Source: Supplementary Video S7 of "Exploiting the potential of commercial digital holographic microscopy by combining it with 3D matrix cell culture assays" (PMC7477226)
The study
The authors test whether a commercial digital holographic microscope (HoloMonitor M4), normally used for cells in 2D culture, can image and measure cultured cells embedded in Matrigel, an extracellular matrix gel.

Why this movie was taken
It belongs to the wound healing invasion assay. U2OS cells were grown in a two-chamber insert; removing the insert left a cell-free gap, and cells and gap were covered with a thick layer of 50% Matrigel. Imaging is label-free: the image is reconstructed from laser phase shifts, with no fluorescent marker. This is a single tilted 3D view, with cell sheets at the far and near edges and the gap between them. Height and colour show optical thickness, from black through cyan and yellow to white (bar 0 to 22 µm). 20× objective, field about 500 × 500 µm. Images were taken every 15 min for a stated 72 h; no clock is printed, and 278 frames at that interval would cover about 69 h.

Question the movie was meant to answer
How do the cells bordering a Matrigel-covered gap behave over time, what shapes do they take, and does the gap change?

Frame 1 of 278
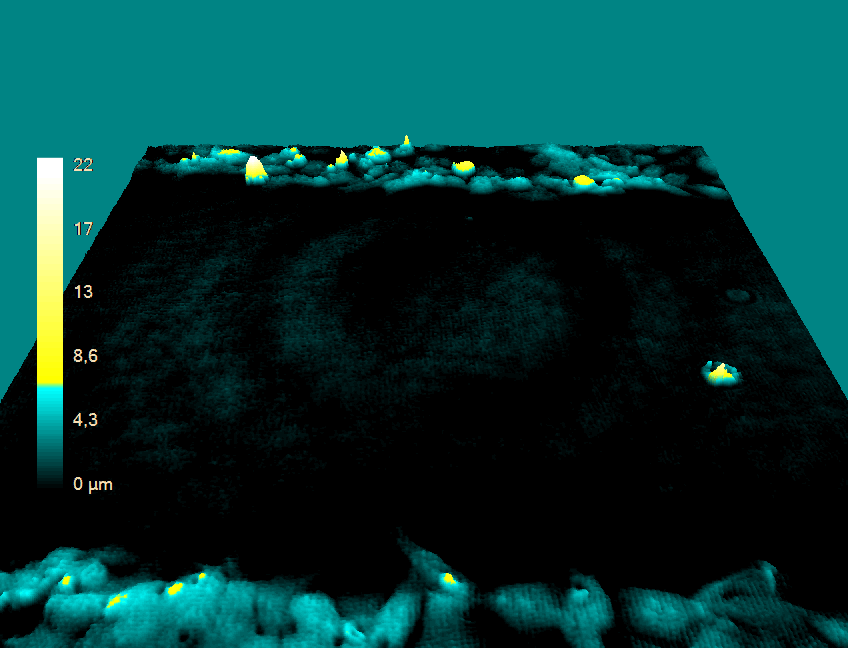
Two sheets of U2OS cells, a human osteosarcoma line, face each other across a gap that the culture insert kept free of cells, and Matrigel now covers both. Matrigel is a basement-membrane gel rich in laminin and collagen IV. Cells at a free edge normally lose contact inhibition on that side, extend actin-driven protrusions, grip through integrins and pull forward. Here they must also push through the gel, digest it, or crawl along the dish beneath it. The experiment asks which shapes they adopt and whether they close the gap; over nearly three days, division could also help fill it.

At the start, invasion has barely begun. The far front is still fairly straight, as the insert wall would leave it, and the gap holds no spread cells; its faint mottling is probably uneven phase background. Most border cells are low and spread, at a few micrometres of optical thickness, which reflects both height and refractive index. Scattered thick peaks are probably rounded cells, either dividing, poorly attached or dying. At the near front, one cell already points a tapered protrusion into the gap, suggesting early polarization. A lone, thick, compact body in the gap is probably a stray rounded cell or cell remnant.

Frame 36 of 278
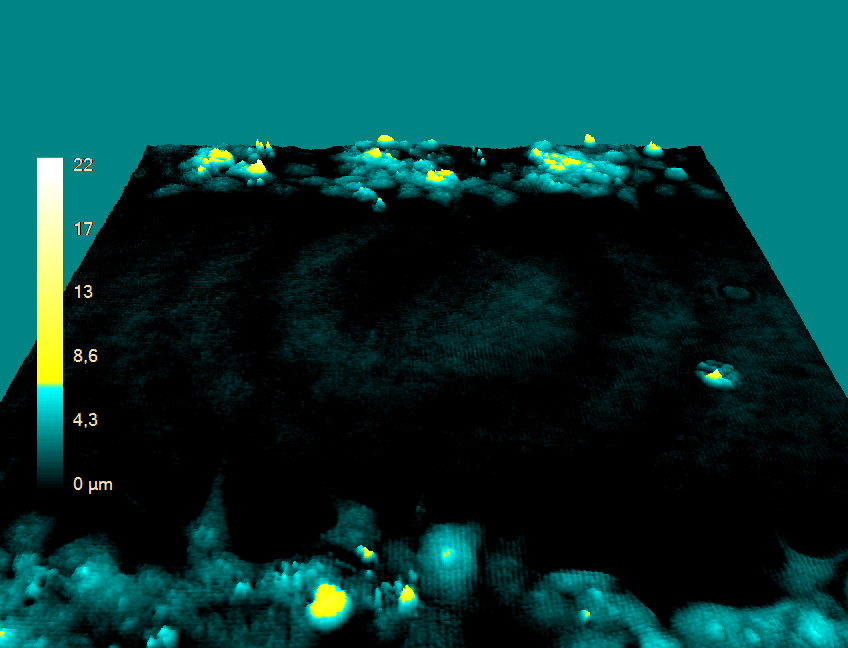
Over roughly nine hours, the near-front cells probe the gap one by one, but the sheet hardly advances and the gap stays about as wide as at the start. The cell that was already polarized stretches into a slender spindle within the first three hours, then shortens and broadens without gaining more ground. Its neighbour sends out a thin, branched process that later fades to a remnant, while other border cells raise pointed extensions. This extend-and-retract behaviour fits mesenchymal, actin-driven exploration: adhesions probably fail to hold, or the gel resists the push, though the movie shows neither directly.

Cell turnover has already begun at this border. One near-front cell rounds for about an hour, becomes two equal round bodies within 15 minutes, and both flatten over the next hour, as expected of mitosis and its daughters. Nearby, another cell rounds, blebs and shrinks to a dense body within about 1.5 hours; blebbing and shrinkage are label-free signs of death (PMC10551030), so apoptosis is likely. The far sheet gathers into thicker clusters, with slight forward bulging and a few tapered border cells. The lone body in the gap neither spreads nor travels, which favours a non-motile cell or remnant.

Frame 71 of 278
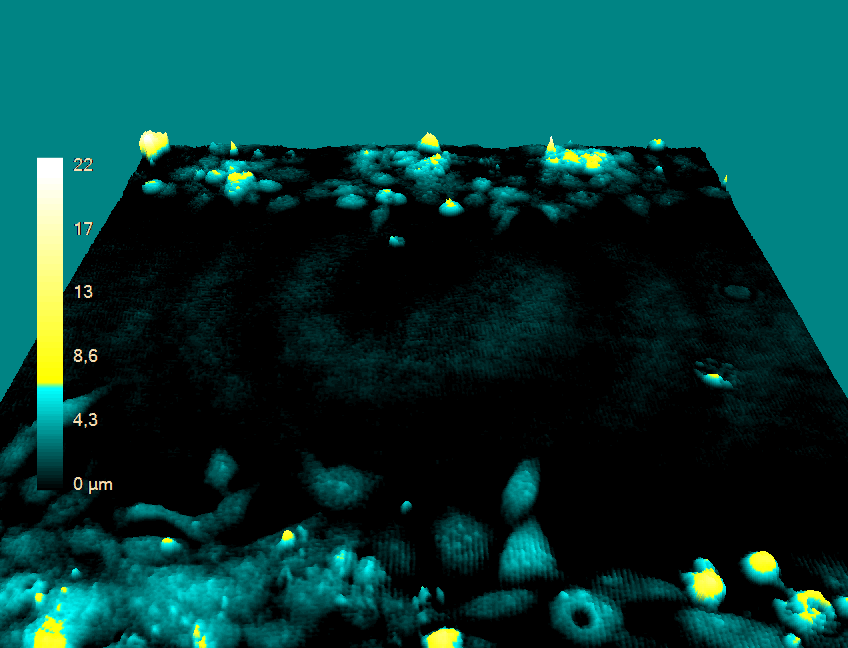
Over almost nine hours, both sheets shift from probing to shedding single cells, so invasion here looks mesenchymal and individual rather than like an advancing sheet. At the near front, one cell moves ahead of its neighbours and another elongates into a spindle late in the interval. At the far front, several cells stretch into tapered points. One pushes out a process within about an hour; its tip pinches off and stays behind as a small, stationary body, while the rest rounds into a separate spindle. Weak cell–cell adhesion in this sarcoma line probably lets cells separate. The movie cannot tell whether they penetrate the gel or crawl beneath it.

Proliferation contributes too, and it reaches the invading cells themselves. A thick border cell becomes two adjoining thick bodies, which separate and flatten again. Soon after, the slender near-front cell that had moved ahead rounds up for about 45 minutes, becomes two stacked round bodies, and both re-elongate within an hour. Both sequences strongly suggest mitosis, so a cell can leave the sheet, divide in the gap and resume a spindle shape. Other cells have newly rounded, but their fate is unclear.

The original lone body in the gap stays put and shrinks, favouring a remnant. The gap narrows only at its margins; its centre remains empty.

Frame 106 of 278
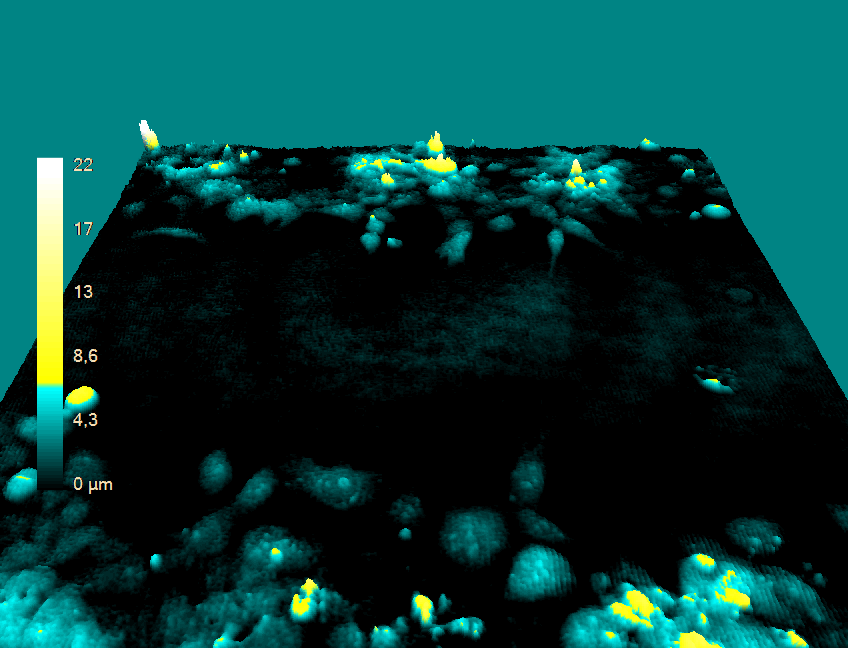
Over nearly nine hours, division helps supply the cells that lead the invasion on both sides. At the far front, a border cell that has stayed round for over two hours splits into separate bodies, and the gapward one elongates within an hour into a leader that pushes into the gap. The spindle beside the small stationary body also rounds and becomes two stacked bodies. Other far-front cells taper toward the gap, and one ends in a thread-thin process. Individual mesenchymal invasion is now widespread on this side, while thick mounds persist behind, so cohesion or contraction probably still holds many cells back.

At the near front, the foremost spindle rounds, becomes two bodies within about 45 minutes, and both re-elongate side by side, later one ahead of the other, with little net advance. The long curved form resolves into two cells: its outer process extends briefly, retracts, and a gap opens between the bodies. The cell behind the foremost pair becomes rounder and thicker.

At the side of the near front, a long, pointed cell collapses into a thick sphere within 15 minutes and stays round for the remaining two and a half hours. Mitotic rounding is likely, though no daughters have appeared. The earlier rounded pair instead joins a lumpy mass, leaving division unconfirmed. The gap's centre remains empty.

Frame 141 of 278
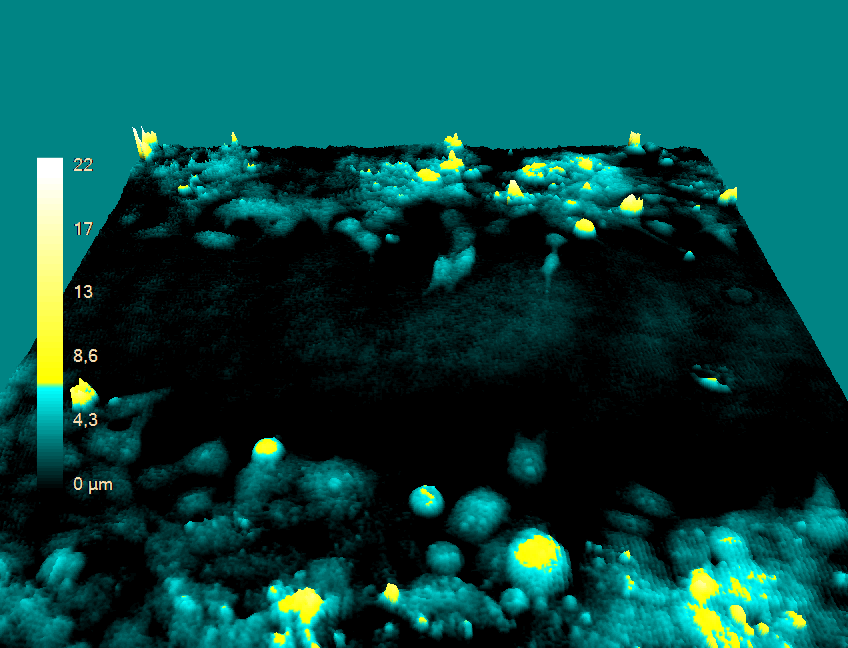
The invading cells keep cycling between stretching, shortening and dividing, so much of their activity yields little net advance. At the far front, the central leader pushes a broad, ragged edge farther into the gap, with a narrower body trailing behind. The neighbour with the thread-thin process withdraws it and rounds up, becomes two round bodies within half an hour, and the gapward one re-extends a slender protrusion within the next hour while its probable sister stays round behind it. An invading cell has therefore divided in place and resumed searching almost at once.

At the near front, a long spindle reaches forward, then its leading end rounds into a thick body in the last 45 minutes. The foremost cell loses its rearward tail and raises two small forward points but barely moves, while elongated bodies separate from the sheet beside it. A near-front cell thickens sharply, becomes two-lobed, then flattens within about 1.5 hours; division is possible, but one lobe merges with a larger neighbour, so I cannot confirm daughters. That neighbour then stays thick for some six hours.

The thick oval at the side persists for over nine hours without daughters, and its smooth outline turns lumpy, so ordinary mitosis now looks unlikely: mitotic arrest, poor attachment or dying fit better. The gap's centre remains empty.

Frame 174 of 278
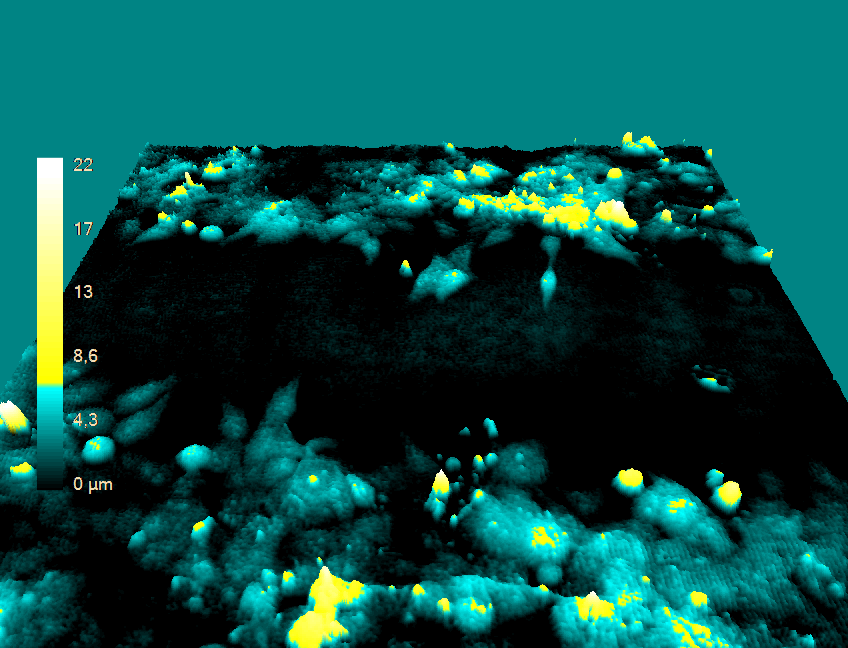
Cell death becomes conspicuous at the near front, so the border is losing cells as well as sending them out. One spread cell rounds and thickens, breaks into dense clumps within about 45 minutes, then scatters small bodies over the next four to five hours, some into the gap. That order fits apoptosis: contraction, blebbing and fragmentation, although no caspase or membrane marker confirms it. The long-rounded oval at the side also breaks into spiky lumps and fragments, probably dying after failing to divide or re-attach. The larger neighbour of the first cell, thick for hours, instead flattens into a broad, elongated cell; prolonged rounding here can therefore end in recovery or in death.

Division continues among the invaders. The thick round cell at the leading margin becomes two stacked bodies, then re-spreads into a forward-pointing spindle, and a cell beside it also splits in two within the hour. At the far front, the cell trailing the central leader rounds and doubles. Late on, two cells behind the leading margin and a separate elongated cell farther along round up, fates unknown.

The leader broadens, and the slender cell creeps slightly forward on a thin rear tether. A border cell's thread-thin process carries the small body tens of micrometres to the leader's side within about an hour, then withdraws and leaves it there. Thick clusters persist behind, and the gap's centre remains empty.

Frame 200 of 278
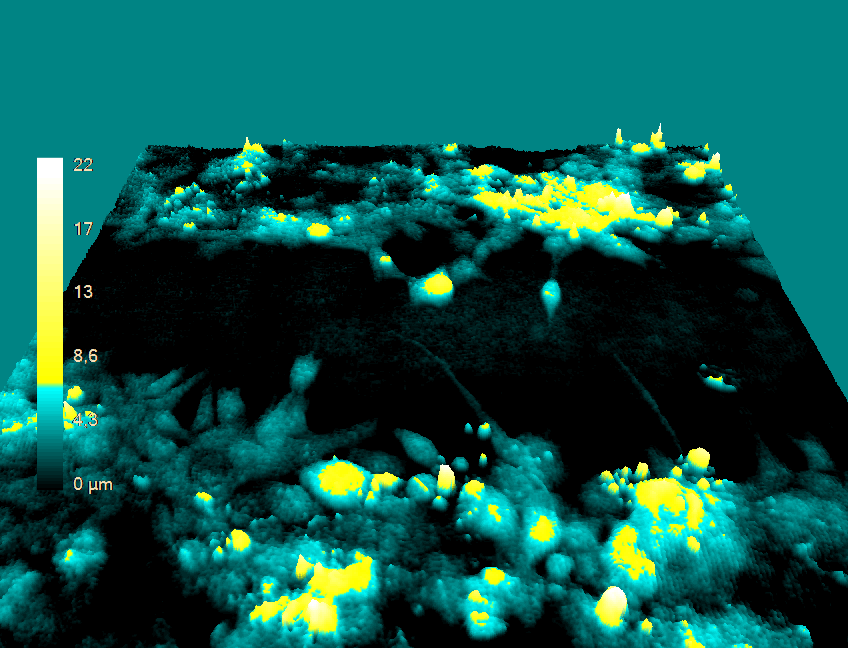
The two fronts now reach toward the gap's middle with thin structures, while no cell body crosses it. Two straight, nearly parallel lines strengthen over the last four to five hours, running from the near front far into the gap. They may be slender cell processes; however, they first show as faint lengths rather than growing from a clear tip, so gel strained by cell traction is also possible.

At the far front, a border cell sends a process that meets the central leader at the small body. The leader then rounds and thickens within about half an hour while staying tethered on both sides, and holds this shape for over three hours without daughters. It rounds roughly 26 hours after the division that probably produced it, so a stalled mitosis is as plausible as contraction.

At the near front, the two cells that rounded behind the leading margin each become two bodies within about an hour and flatten, consistent with two divisions, and the leading spindle extends before its tip swells, perhaps as the cell body moves forward. Farther along, a broad cell thickens, surrounded by small round bodies: blebbing and early death are possible, but unconfirmed.

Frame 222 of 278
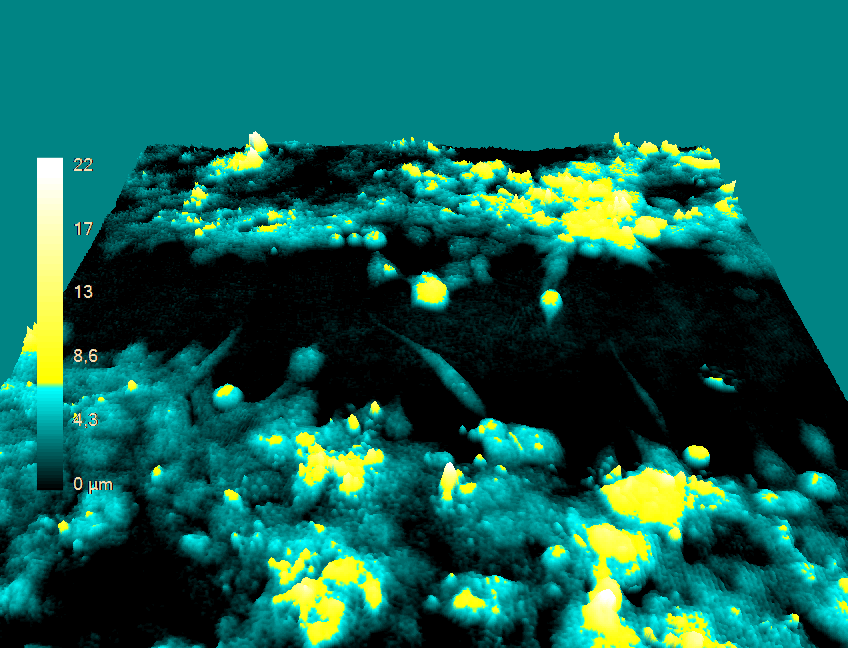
The near front now commits a single cell to invasion. The more central of the two straight lines fills out over about five hours into a tapered spindle, with a thread-thin leading end already well inside the gap. This makes it a cell and its process, so my strained-gel alternative now looks unlikely there. The spindle has probably moved its nucleus and cytoplasm into a path its process laid down earlier, as mesenchymal cells do elsewhere. The cell beside its base thickens late on and now sits apart from it. The second line broadens slightly, probably a thinner cell doing the same.

Farther along, another cell extends a slender process while its neighbour rounds up within the last hour, from mitosis or lost adhesion. The swollen tip I read as a body moving forward stays put as the larger body behind draws back, suggesting two cells.

One thick near-front cell breaks into lumps within an hour, possibly dying. The broad cell with suspected blebs instead remains one thick mass. At the far front, the leader stays rounded and the slender cell shortens.

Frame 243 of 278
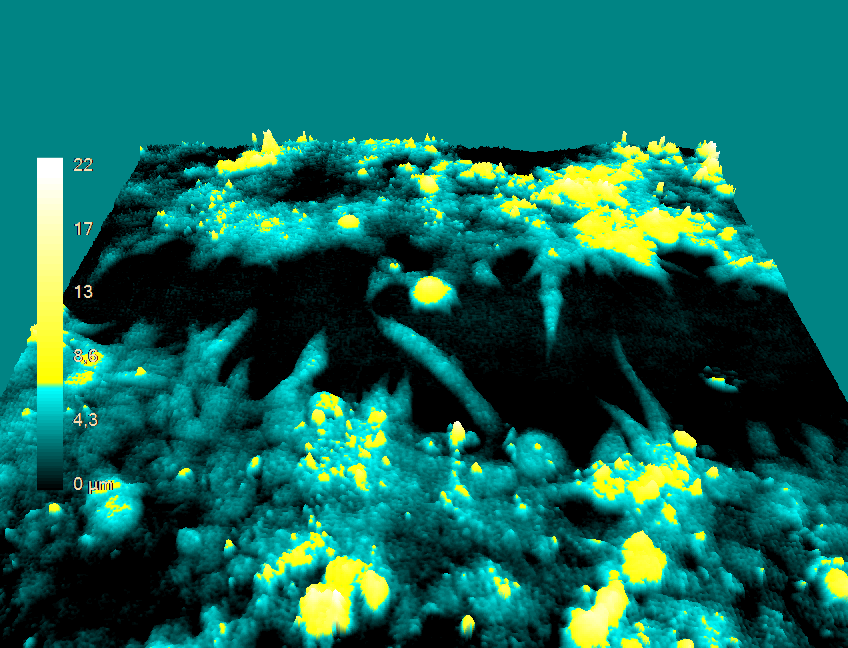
The invading cells now turn their thin processes into full protrusions, and one nearly bridges the gap. Over about five hours, the central near-front spindle broadens along its whole length until its leading end lies close to the far-front cell beside the still-rounded leader, though I cannot confirm contact. The second line thickens too and, within two hours, joins a broad base at the near front; a second prong then rises beside it. This confirms a cell process there. The thick mass behind breaks into lower lumps, perhaps as cells spread forward, although fragmentation is possible.

Several invaders also divide. At the far front, the slender cell's rounded body becomes two stacked bodies within 45 minutes, then re-extends into a long, tapered spike, so its shortening was mitotic rounding. This comes 25 hours after the division that probably produced it, a plausible full cell cycle. The border cell tethered to the leader also rounds, becomes two bodies and re-spreads within about an hour. At the near front, the cell at the spindle tip rounds for some two hours, is cleft into two lobes, then re-spreads into a forward-pointing spindle, another probable division. Scalloped edges and new points on both fronts narrow the gap, but it remains open.

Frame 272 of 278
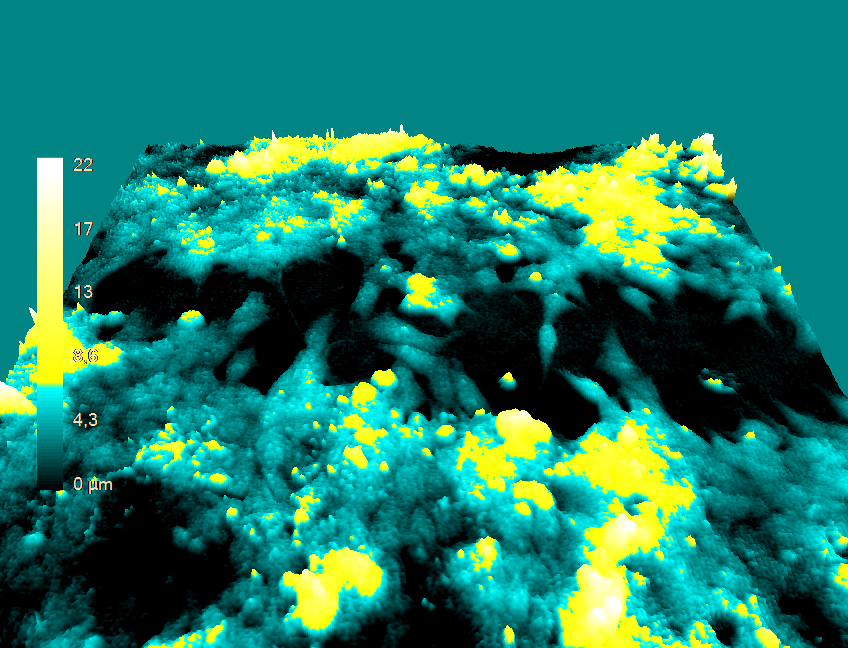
Invading cells from both sheets now populate the middle of the gap and begin to bridge it, over about seven hours. The central near-front spindle spreads and resolves into several flattened, overlapping cells or processes that run up to the far-front leader. Beside them, a hair-thin process appears to link another near-front cell with the far sheet, though contact remains unproven. At the far front, the spiked cell gathers its body farther along its process and thins behind, probably moving its nucleus forward. Its fine tip closely approaches the second near-front prong, now a separate spindle.

The long-rounded leader lowers and spreads a thin skirt after some twenty hours, so its rounding was at least partly reversible, although its lumpy top leaves damage possible. Near the spindle's base, a small thick body, probably debris of a dead cell, moves into the gap on a thin process within about 1.5 hours; the process then withdraws and leaves it stranded. A small cell beside the spindle rounds and becomes two bodies, a probable division. The rounded cell at the base thickens sharply, without clear daughters. Thick mounds also expand in both sheets, as they have for many hours, though a rising phase baseline exaggerates the latest increase. Individual cells span parts of the gap, but it remains open between them.

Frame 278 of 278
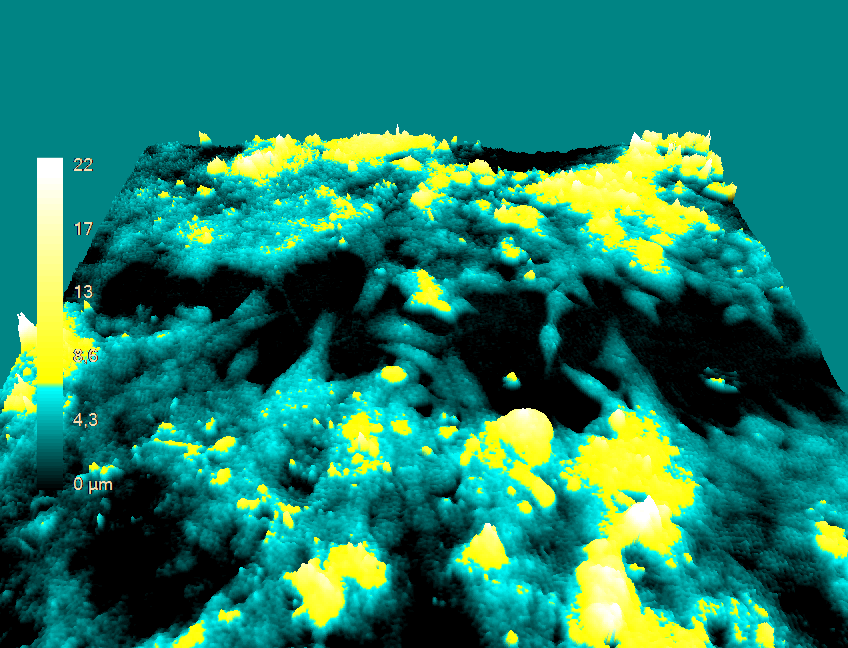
In the last hour and a half, the gap stays open while individual cells hold the bridges they have built. The spiked far-front cell and the second near-front spindle now lie almost tip to tip, but contact is still unproven. The hair-thin process persists, and the flattened cells running up to the leader stay in place, so these extensions are probably anchored at both ends.

Proliferation probably continues at the near front. Toward one side, a small rounded cell at the edge becomes two stacked bodies within 15 minutes, then flattens within the next half hour, as expected of daughters re-spreading. The large thick cell near the spindle's base smooths into a dome without dividing, so mitotic arrest or lost adhesion remains possible. Round lobes swell at the leader's margin and vanish again within about 45 minutes, most like blebbing under strong cortical contraction, so its recovery is incomplete.

Over about 69 hours, these U2OS cells narrowed the gap by individual, mesenchymal-looking invasion together with repeated division, including division of the invading cells themselves. Whether they moved through the Matrigel or beneath it remains unresolved.

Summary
U2OS cells invaded the Matrigel-covered gap mainly as individual, mesenchymal-looking cells, with the sheets filling in behind them. This fits actin-driven protrusion and integrin traction, though neither was labelled. For about nine hours border cells extended and retracted processes with no measurable narrowing. Single cells then separated from both fronts by about 10–12 h. Many still alternated between stretching, shortening and rounding, so net progress was slow: the typical open width had fallen by roughly two fifths by 43 h and by about three quarters to four fifths at the end.

Division was frequent from the first nine hours and often happened in the leading cells, which rounded, split and became spindles again within an hour or two. One invading far-front lineage divided twice, 25 h apart. Death also recurred: a border cell blebbed and condensed at about 6–8 h, a long-rounded cell broke up from about 35 h, and another fragmented at about 38 h and scattered small bodies until 43 h, probably by apoptosis. From about 45 h, long thin processes reached into the gap, and the most central had filled out into a spindle by 55 h. By 60 h both borders were scalloped with pointed cells. Between 68 and 69 h, cells or their processes spanned much of the gap in places, while thick mounds had grown within both sheets.

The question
The movie answers this partly. Border cells probe, elongate and advance mostly one by one, and the gap narrows substantially without closing. The borders are fairly straight in frame 1; separate oval and tapered cells precede them in frame 106; spindles, broad ragged cells and rounded cells coexist in frame 174; long processes dominate in frame 243. In frame 278 cells appear to bridge the gap, but empty spaces remain. In the paper's companion migration movie, by contrast, cells enter the gap mostly as compact, rounded to polygonal cells and nearly fill it, without comparably long processes. Direct contact between opposing cells is unproven. The movie does not show whether cells moved through the gel or beneath it, and with one unlabelled field it cannot separate the contributions of migration and division.

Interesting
1. A thin process appeared to precede the cell body: a faint line (about 45–50 h) became a thick spindle (55–60 h). The cell may lay down an adhesive or digested path before moving its nucleus, a step considered critical in 3D matrix (PMC6158345). I am moderately confident. Labelled nuclei and membranes, collagen-labelled or fluorescent gel, and protease inhibitors would test this.

2. The far-front leader rounded at about 46 h, roughly one cell cycle after the division that probably produced it, stayed round for about twenty hours, then partly re-spread without visible daughters and blebbed at the end. A failed mitosis and sustained contraction are both plausible; confidence is low in either. A cell-cycle reporter, a histone label and ROCK inhibition would distinguish them.

3. Thin processes left small bodies in the gap three times (about 10, 40 and 64 h): a tip or fragment moved forward, the process withdrew, and the body stayed. Once an existing body was carried to the leader. Processes may shed their tips or drag adherent debris; a membrane label would tell. Confidence in the movement is high, in its cause low.

4. Thick mounds grew in both sheets as their edges advanced, well before the phase baseline rose in the last hours. Cells may be piling up through division and cohesion, or growing upward into the gel. Confidence in the growth is moderate, in its cause low, because optical thickness includes refractive index. Confocal stacks with nuclear and cadherin staining, plus proliferation blockade, would test this.

